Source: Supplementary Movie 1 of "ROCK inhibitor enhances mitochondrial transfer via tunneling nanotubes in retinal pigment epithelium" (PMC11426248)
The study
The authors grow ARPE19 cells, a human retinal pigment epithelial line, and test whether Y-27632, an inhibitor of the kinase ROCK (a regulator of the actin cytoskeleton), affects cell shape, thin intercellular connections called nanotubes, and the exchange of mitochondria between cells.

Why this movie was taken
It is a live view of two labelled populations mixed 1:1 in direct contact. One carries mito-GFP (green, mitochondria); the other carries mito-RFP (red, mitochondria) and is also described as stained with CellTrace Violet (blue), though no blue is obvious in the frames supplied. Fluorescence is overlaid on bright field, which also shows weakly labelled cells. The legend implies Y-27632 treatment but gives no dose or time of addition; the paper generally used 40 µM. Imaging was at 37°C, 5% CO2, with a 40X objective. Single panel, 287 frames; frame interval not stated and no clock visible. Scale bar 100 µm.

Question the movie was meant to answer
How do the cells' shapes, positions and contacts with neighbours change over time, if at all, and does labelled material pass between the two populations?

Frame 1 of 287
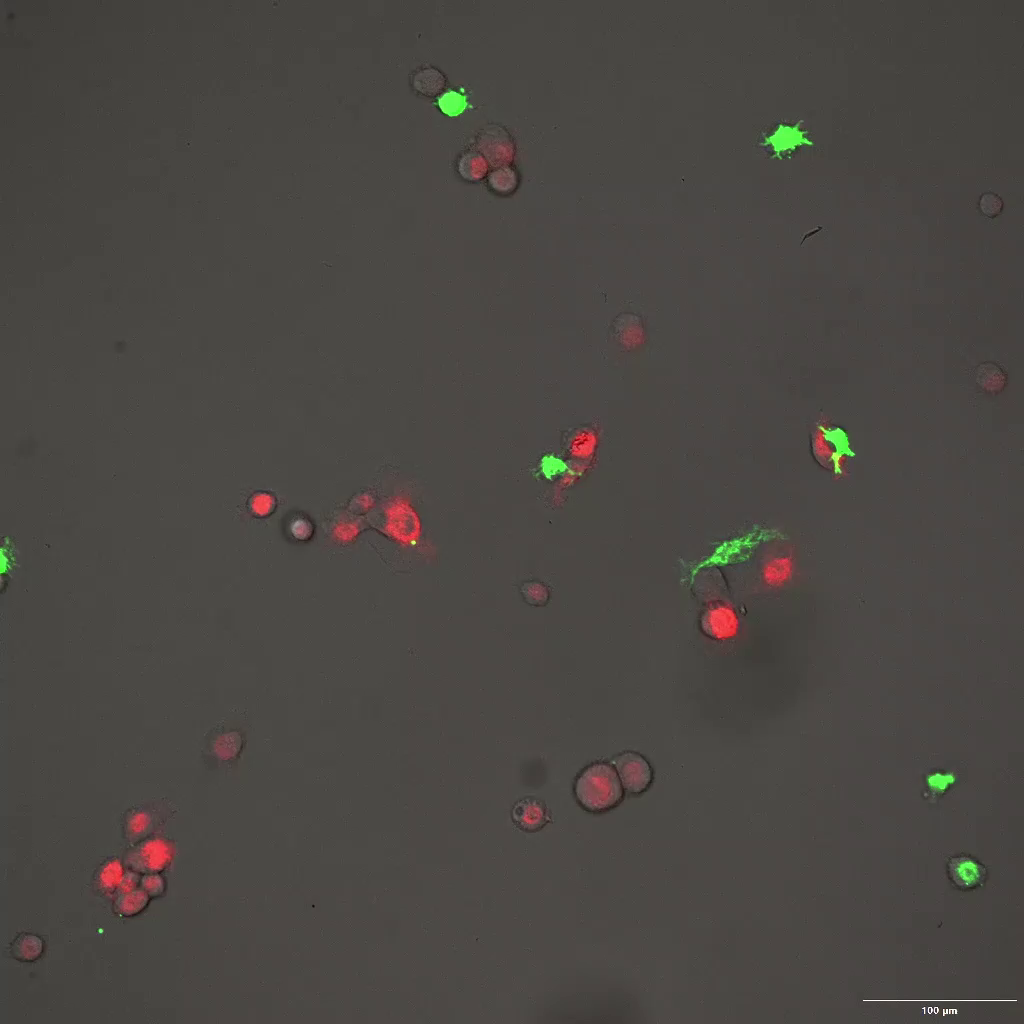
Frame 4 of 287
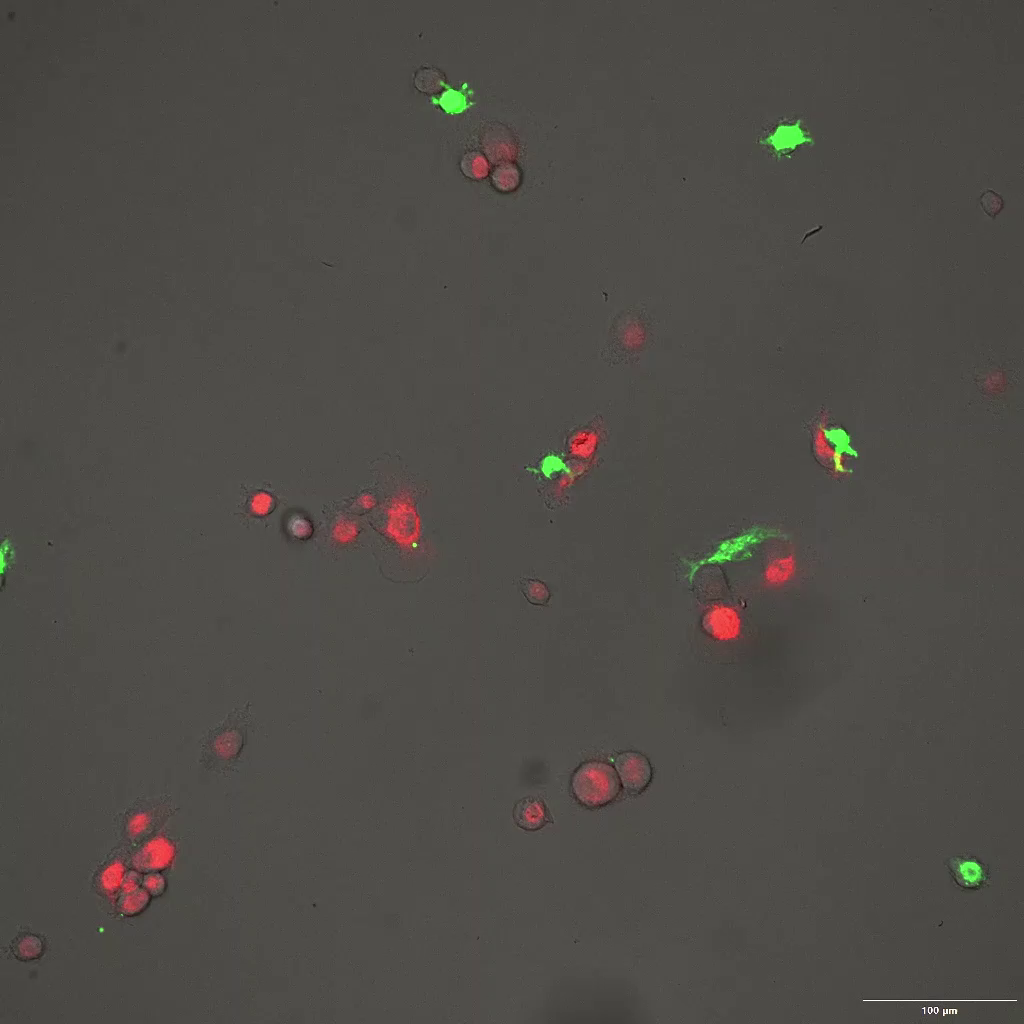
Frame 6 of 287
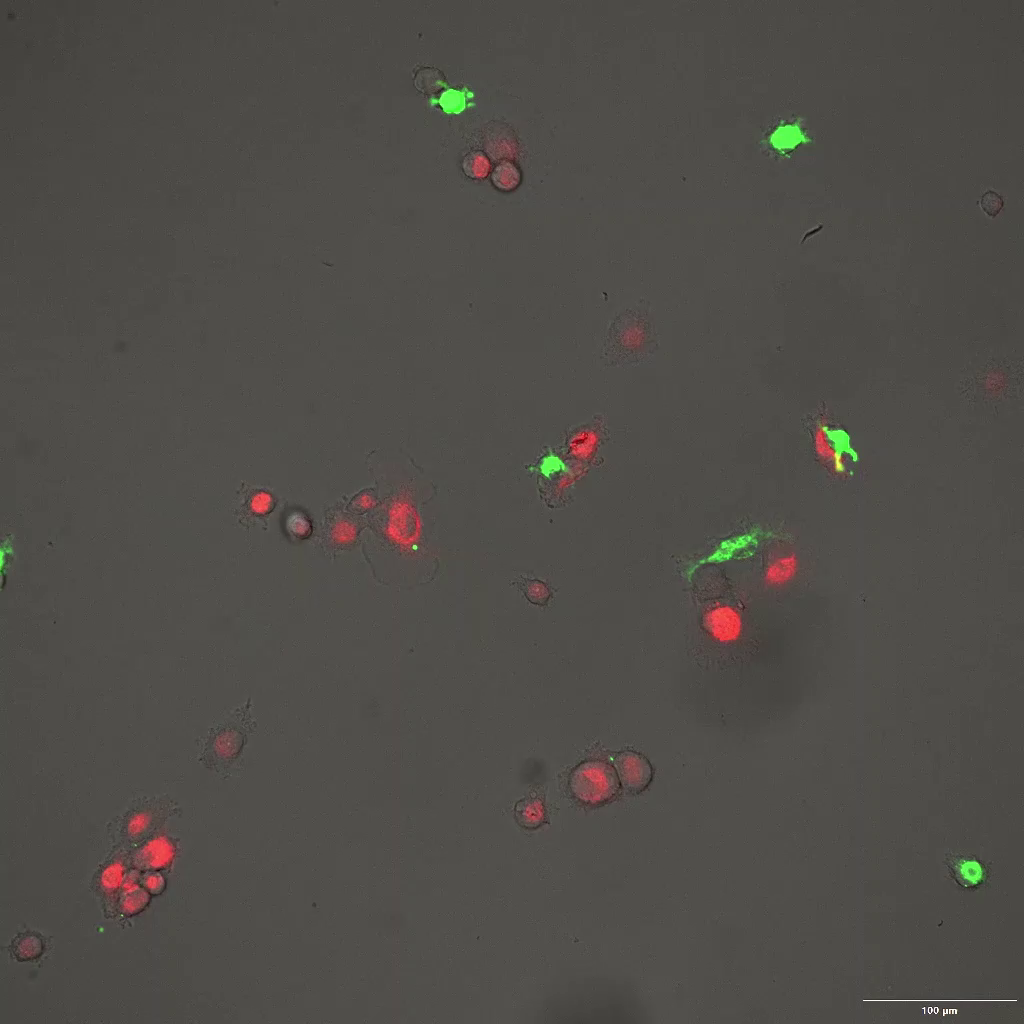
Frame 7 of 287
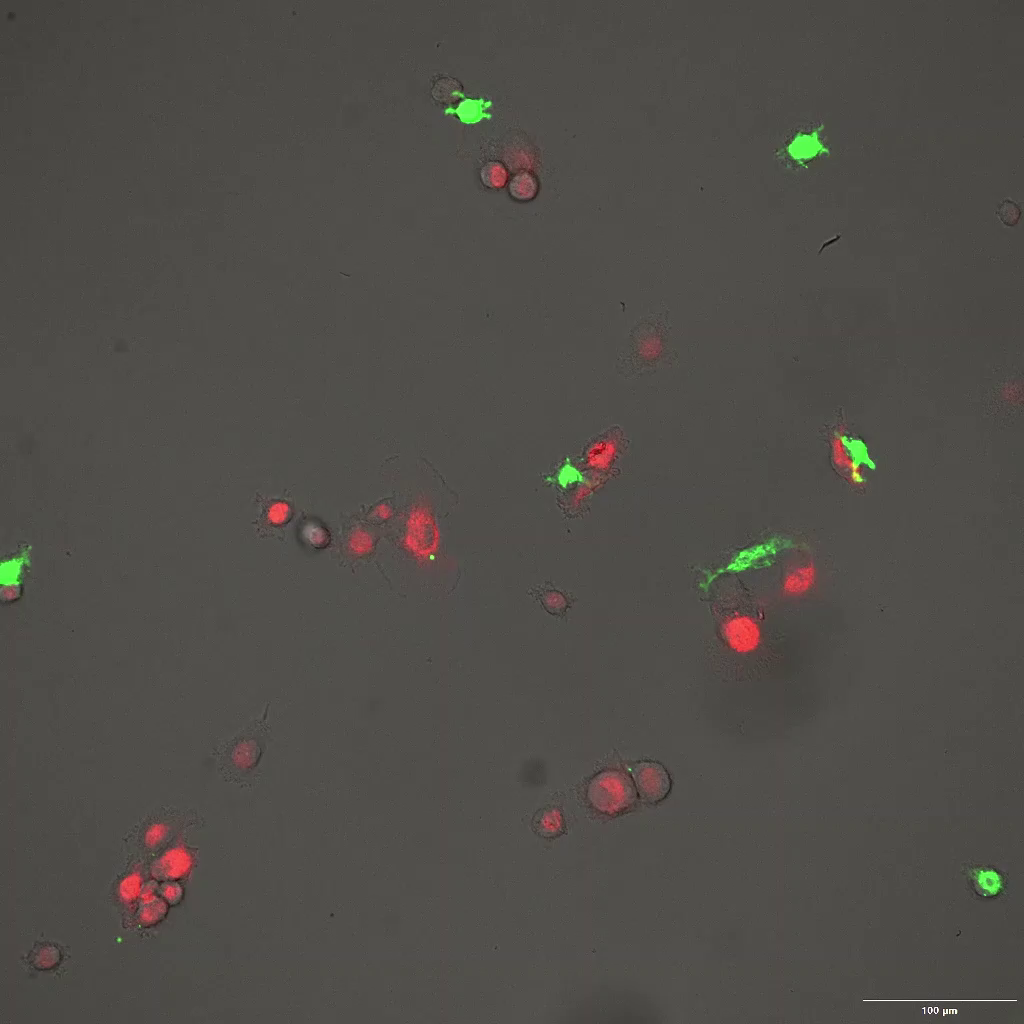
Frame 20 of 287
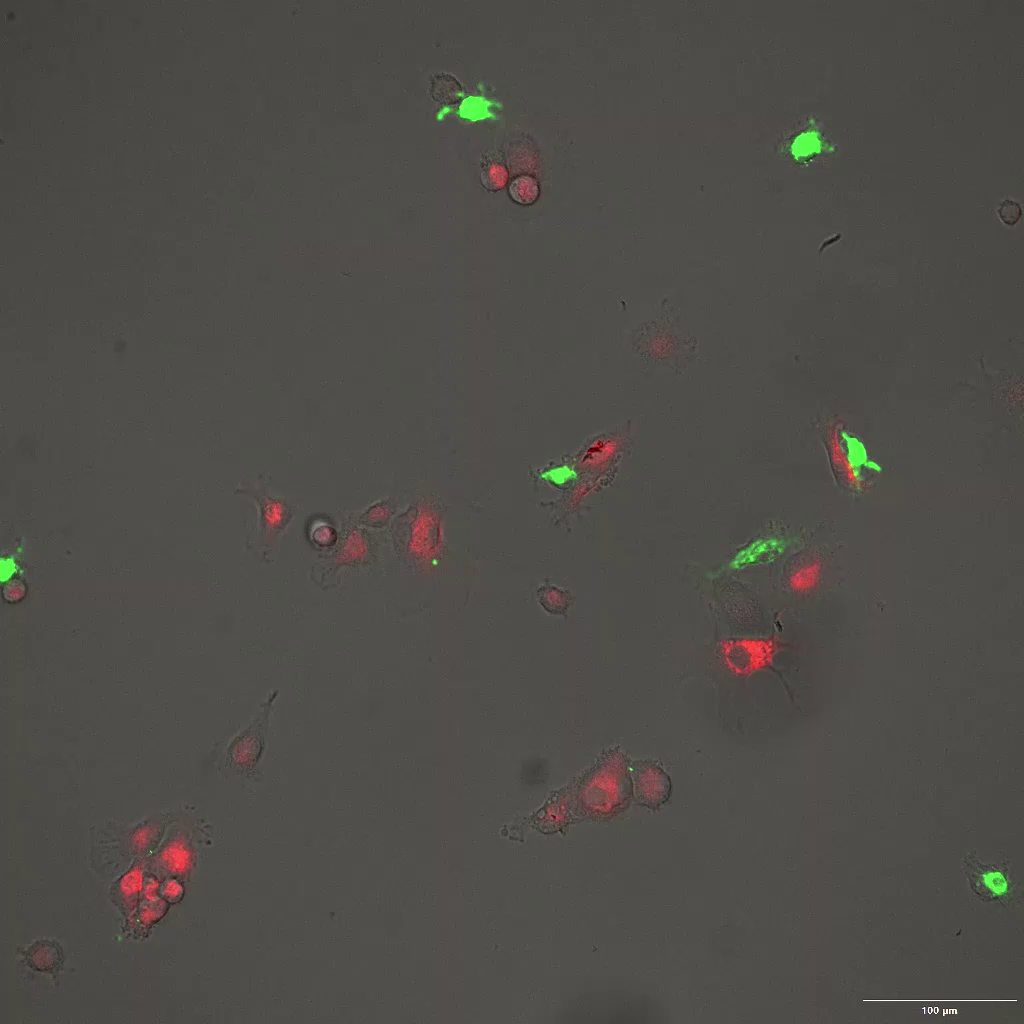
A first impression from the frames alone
A mito-RFP cell captures a cell-free mito-GFP particle and keeps it compact for a very long time. Seen: a mito-GFP dot lies on substrate outside any cell from frame 1. A mito-RFP cell's tip reaches it at about frame 56, and it is carried rearward (60-72), dims, then stands bright on the opposite cell edge (175-181) and rides there before becoming faint by 287. Established: retrograde actin flow moves surface-bound particles, and RPE cells are phagocytic. Inference: this contact-and-pickup route needs no nanotube, yet an endpoint count would score the cell as double-labelled. The reappearance as an intact dot argues against fusion with the host mitochondrial network and favours surface cargo or an undegraded vesicle.

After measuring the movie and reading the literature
Cell picks up and carries a stray particle
In one event in one field, a loose fluorescent particle about 3 micrometres wide, glowing in both the green and the violet channel, was touched by a red-labelled cell after nearly 5 hours and carried for most of the next 19 hours as a compact speck with no nanotube visible; nothing shows that it was a transferred mitochondrion or that it entered the cell.

This rests on one event: one particle, one cell, one field. What the particle was, whether it went inside, and what moved it are untested and cannot be tested in these files.

A bright dot lies on bare substrate beside a cluster of mito-RFP cells. Movie 2 is the same recording with F-actin and violet recipient dye added, so it adds channels but no replicate. Fig 5A implies 5 minutes per frame. For about 4.7 hours the dot is isolated, with no process visible in bright field or F-actin. A cell tip covers it near frame 57. It moves rearward about 13 um in 75 minutes, is seen dimly within the cell's projection, reaches the opposite flank at 172-175, stands outside the outline until about frame 268, then fades. In the dim stretch it exceeds the 95th percentile of a 405-sample null in 61 of 61 frames, although it is very weak at 150-160 and tracking was guided.

Three parts of the first interpretation weaken. First, mito-GFP identity is not shown. At frame 1 the violet/green ratio (1.15) lies within the range of 7 mito-GFP cells, so it says nothing. At frame 200 the dot is at 0.90 against 0.06-0.36 in 7 of 7 cells: it keeps violet that living GFP cells lose. Debris of either origin fits. Second, dimming does not show degradation, because the untouched dot dims fourfold and recovers in both channels. Third, retrograde flow is unproven, as net speed is about 0.17 um/min, far below beads on fibroblast lamellipodia under Y-27632.

What remains is a caution. A violet recipient cell acquired a compact green spot with no visible nanotube. The paper scores donor mitochondria in violet cells and marks small puncta in Fig 4G. Its 0.4 um transwell would also stop a ~3 um particle (inference). Against a wide effect, control transfer rates are mostly low and inhibitors reduce transfer, though they would also impair uptake. How many scored puncta arose this way is unknown; at least three other compact dots were on cells by frame 3, with no pickup seen.

ARPE-19 particle uptake and retention is known, so this is a new case of a known kind. Engulfment with reversible GFP loss and return to the surface is not excluded but weak (8%). A z-stack, an external quencher and a debris-only control would decide it.

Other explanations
1) Fragment or bleb of a mito-GFP cell. For: GFP cells also show violet early (7 cells, 0.39-1.33). Against: ratio later departs from 7 of 7 live cells; a detached fragment might do so. ~40%, overlaps the main account.
2) Autofluorescent or dye-loaded debris without GFP. For: violet, green and some red in one particle. Against: no control. ~35%, overlaps.
3) Engulfed, later expelled or in a bleb. For: within the projection 60-173, enters one flank and exits the other; green falls more than violet 60-112. Against: passing over or under looks the same; violet over a violet cell is unreliable. ~25%.
4) Two different particles. For: weak signal 150-160, other specks and bright dots nearby. Against: 61 of 61 frames above the null 95th percentile, small steps, visible path to the edge. ~10%.
5) Nanotube delivery or unseen donor process. Against: isolated for 56 frames in two contrasts; a process below resolution cannot be excluded. ~4%.
6) Codec or drift artefact. Against: in two separately encoded movies. ~1%; codec may distort intensity over the magenta cell.

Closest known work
NEAREST OPENED: PMC6760193 (passages). ARPE-19 cells spontaneously phagocytose isolated melanosomes and keep them (at least 4 weeks, unpublished note there). Same: cell line, particle pickup, long retention. Differs: supplied melanosomes, no Y-27632, no live track. LEFT AS NEW: only one live-tracked pickup of a stray dual-coloured particle in a mitochondrial-transfer assay.
PMC5299216 (opened, passages): beads on fibroblast lamellipodia go rearward, 27% slower under 50 uM Y-27632. Same: rearward surface cargo. Differs: far faster, placed beads.
PMC2518865 (search abstract only): virus particles move rearward on HeLa protrusions. Different cargo and scale.
PMC9924973 (search abstract only): mitochondria transfer with CellTrace and microvesicle check. Similar assay.
PMC11426248 (source, opened): reads green puncta in violet cells as transfer.

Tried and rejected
Bright-field registration missed stage drift because fixed shading dominates; fluorescence registration replaced it but includes cell movement. An unguided tracker lost the dot near frame 121 and is not used after it. A late green-violet offset of ~1.7 px suggested a two-part particle; a control dot also shows ~2.7 px in another direction, so dropped. Signed edge distance is invalid where the dot's own red passes threshold (frames 1-7, 43-56). Early violet/green ratio as proof against mito-GFP was withdrawn: it lies within the GFP-cell range. Particle census in Movies 3 and 4 was uninformative, and its on/off-cell flag misclassifies the free dot at frame 1. Intensity loss as proof of degradation was rejected, since the dot dims as strongly while free.

